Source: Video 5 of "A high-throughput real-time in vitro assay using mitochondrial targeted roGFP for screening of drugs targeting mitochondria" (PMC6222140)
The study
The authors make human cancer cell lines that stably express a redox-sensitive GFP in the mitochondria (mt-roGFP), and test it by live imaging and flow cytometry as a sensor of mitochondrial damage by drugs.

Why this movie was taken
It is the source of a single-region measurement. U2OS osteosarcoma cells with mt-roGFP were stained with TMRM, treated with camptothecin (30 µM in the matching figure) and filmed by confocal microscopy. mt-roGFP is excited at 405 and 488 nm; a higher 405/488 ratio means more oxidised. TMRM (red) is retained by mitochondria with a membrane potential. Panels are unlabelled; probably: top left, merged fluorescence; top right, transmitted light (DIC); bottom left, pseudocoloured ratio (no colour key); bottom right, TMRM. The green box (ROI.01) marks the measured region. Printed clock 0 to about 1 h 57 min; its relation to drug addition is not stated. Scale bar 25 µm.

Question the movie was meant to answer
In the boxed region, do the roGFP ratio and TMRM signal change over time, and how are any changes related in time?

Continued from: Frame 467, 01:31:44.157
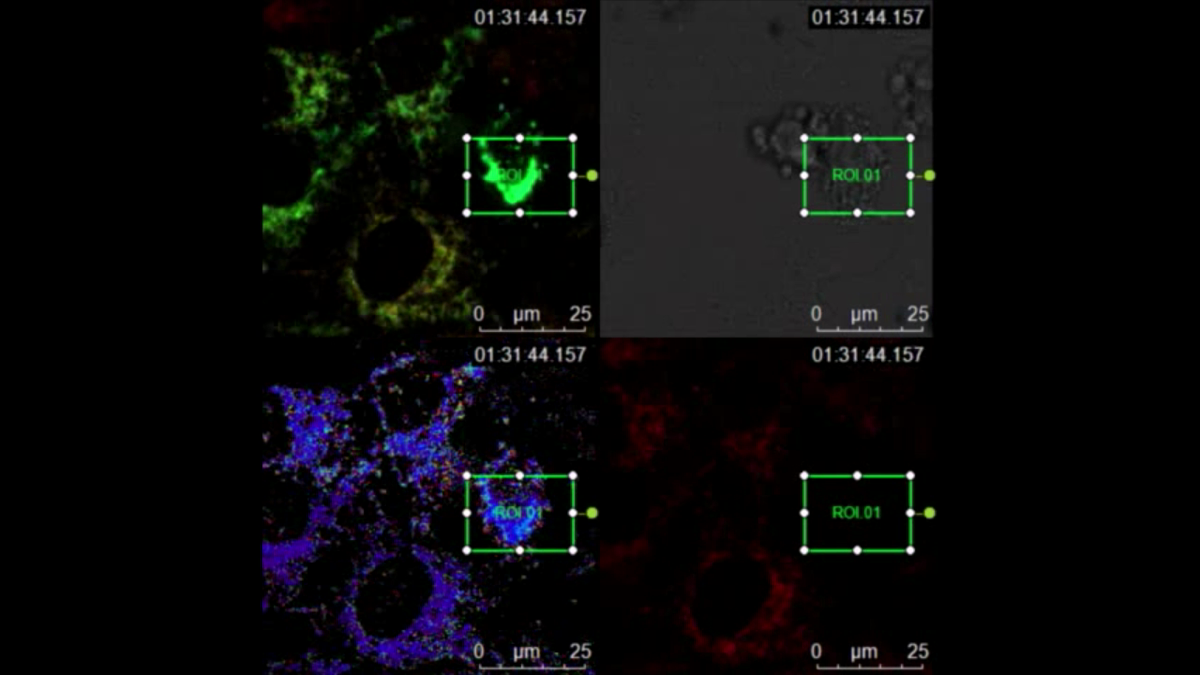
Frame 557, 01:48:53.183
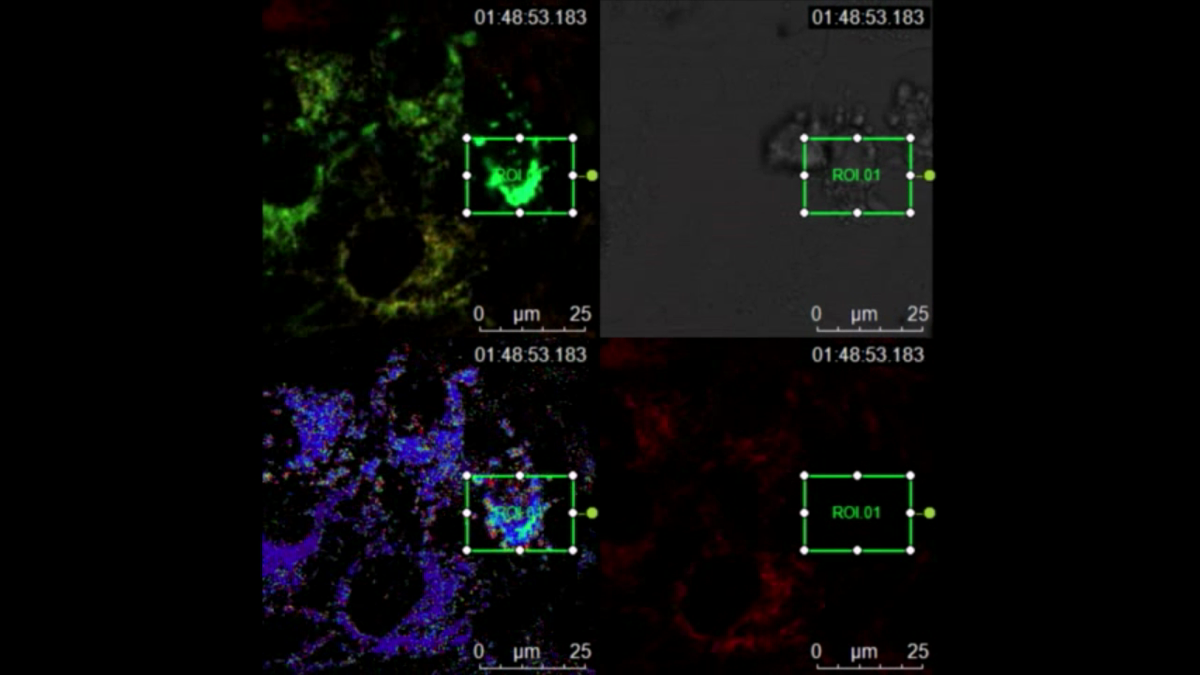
The boxed cell's matrix probably keeps oxidising, gradually at first and then faster. The roGFP ratio creeps further through 97 and 103 minutes, then moves more at 106 and again at 109, most strongly in the base and lower flank away from the rounded body. Antioxidant supply may be failing as execution proceeds. Saturation could exaggerate the strongest shift, but moderately bright mitochondria move too, and parts of the base with the same sensor brightness now differ in ratio, so brightness alone does not set it. The cell below keeps its earlier ratio, arguing against field-wide drift. TMRM stays at background in the box throughout, so this oxidation deepens long after the potential was lost.

The boxed cell's mitochondria lose the tall arm by 97 minutes and settle into a low crescent, with detached pieces above. The neighbouring rounded body loses most of its knobs by about 100 minutes, becoming broader and smoother; blebs may have retracted or merged, or the cell may be swelling. The cell below keeps both its TMRM and its roGFP signal, so it probably remains polarised.

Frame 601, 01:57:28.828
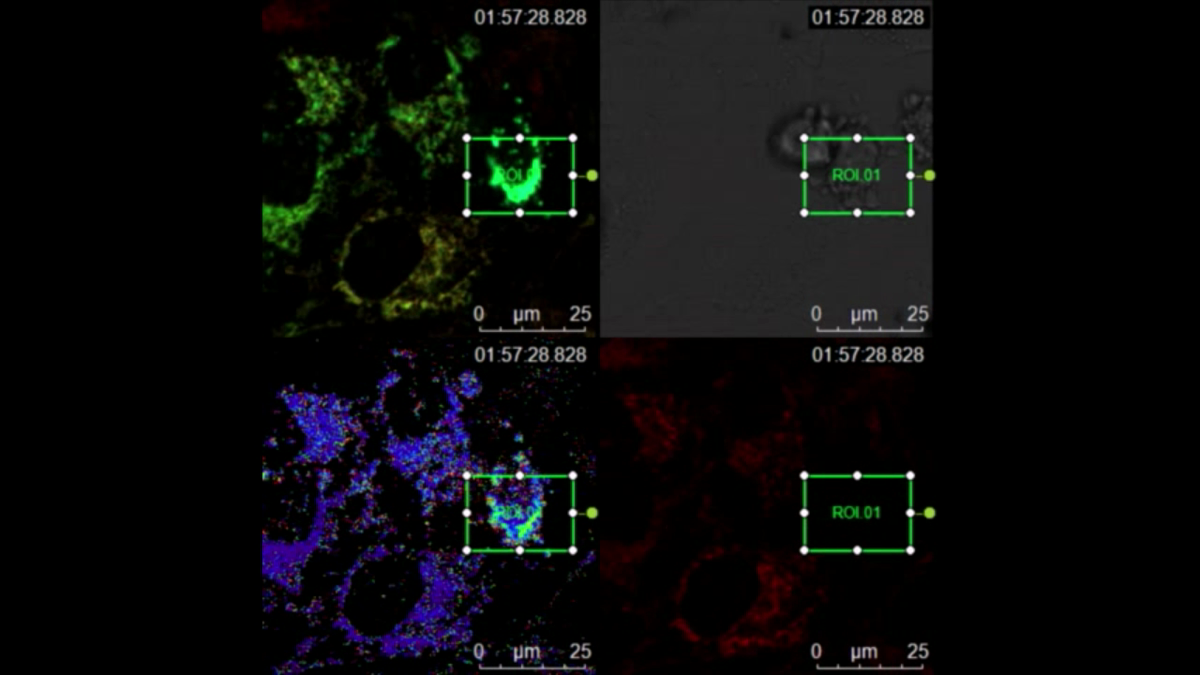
The boxed cell's matrix probably keeps oxidising to the end of the recording. The roGFP ratio moves further by 112 minutes and reaches its most displaced values at 117, most strongly in the base and lower flank away from the rounded body. The upper part of that same flank lags, and the opposite half of the base shifts less although its sensor is just as bright. Mitochondria within this cell may therefore be losing antioxidant capacity unevenly; saturation could exaggerate the peak values but does not by itself explain this difference. The cell below keeps its earlier ratio and its TMRM, so it probably remains reduced and polarised.

The boxed cell's mitochondria settle into a narrower cup with two arms, while fine blebs persist. The rounded body becomes a smoother dome with few knobs, perhaps swelling as its cortex fails, though sharper focus contributes.

Overall, the boxed cell's weak TMRM holds until 60 minutes, falls at 63 and 66, and is near background by 69. The first coherent ratio shift appears only at 69, together with contraction, and then deepens for the rest of the recording. Depolarisation therefore precedes detectable oxidation by about 3 to 6 minutes in this cell, and strong oxidation follows roughly 40 minutes later.

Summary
In U2OS mitochondria, the respiratory chain sustains the potential that retains TMRM, while the glutathione system keeps matrix roGFP reduced. For about 60 minutes, the boxed cell's mitochondria rearranged around the nucleus with an unchanged ratio and steady TMRM, weaker than in most neighbours but well above background. Most apparent fragmentation reversed, fitting movement or focus.

TMRM then fell by about 40% at 63 minutes and 70% at 66, and was near background by 69, while sensor brightness did not fall. Between 66 and 69 minutes the cell contracted, packed its mitochondria into a bright mass and blebbed widely, probably entering apoptotic execution; a few small bodies had appeared at 66. The first coherent ratio shift came at 69. It deepened to about 77, stepped up at 83-86, crept on to about 103 and rose faster to 117, probably reflecting worsening matrix oxidation. The cell below kept its ratio and TMRM; the cell above wandered slightly in ratio but kept most of its TMRM, so the collapse was cell-specific. An edge cell that rounded early blebbed from about 89 minutes, and the rounded body, blebbing from the start, became smoother after about 100.

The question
The movie answers this for one cell. Both signals change: TMRM is lost between 60 and 69 minutes, and the ratio first shifts at 69. Potential loss therefore begins about 3 to 6 minutes, one to two time points, before detectable oxidation, and strong oxidation follows roughly 40 minutes later. Bleed-through, focus and bleaching do not explain the loss: the sensor stayed as bright or brighter and the cell below kept its TMRM.

The oxidised direction has no key here, but sister recordings support it: with an uncoupler, TMRM is nearly gone by 6 minutes and the ratio shifts only by 12, in the same colour direction. In the long camptothecin recording, TMRM also falls before strong ratio change in most of the field. What starts the loss, and any causal role for camptothecin here, remain unresolved; no untreated control is shown. In HeLa cells depolarisation coincides with cytochrome c release (PMC5520905), but nothing here reports that.

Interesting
First, loss of potential leads, contraction and a small ratio shift follow, and strong oxidation builds over the next 40 minutes or more. Outer-membrane permeabilisation could impair respiration first, with antioxidant supply failing later. Confidence in the order is good for this cell, and low for the mechanism. Faster imaging with a cytochrome c or Smac reporter, with or without caspase inhibitor, would test it.

Second, late oxidation is uneven, strongest in one half of the crescent's base and its lower flank (109-117 minutes), although the other half is equally bright. Mitochondria within one cell may fail separately, perhaps after network fission. Confidence is moderate, because the brightest sensor may still saturate. Z-stacks at several laser powers, with photoactivation to test matrix continuity, could distinguish these.

Third, the boxed cell had weak TMRM and the brightest sensor, then contracted and blebbed while its roGFP-bearing neighbours did not. Weak TMRM alone does not predict this: the cell at the left edge had a similarly low level and kept both its TMRM and its ratio to the end. High sensor expression might burden cells, but confidence is low from one cell. Tracking many treated and untreated cells could relate starting TMRM and roGFP levels to time of blebbing.

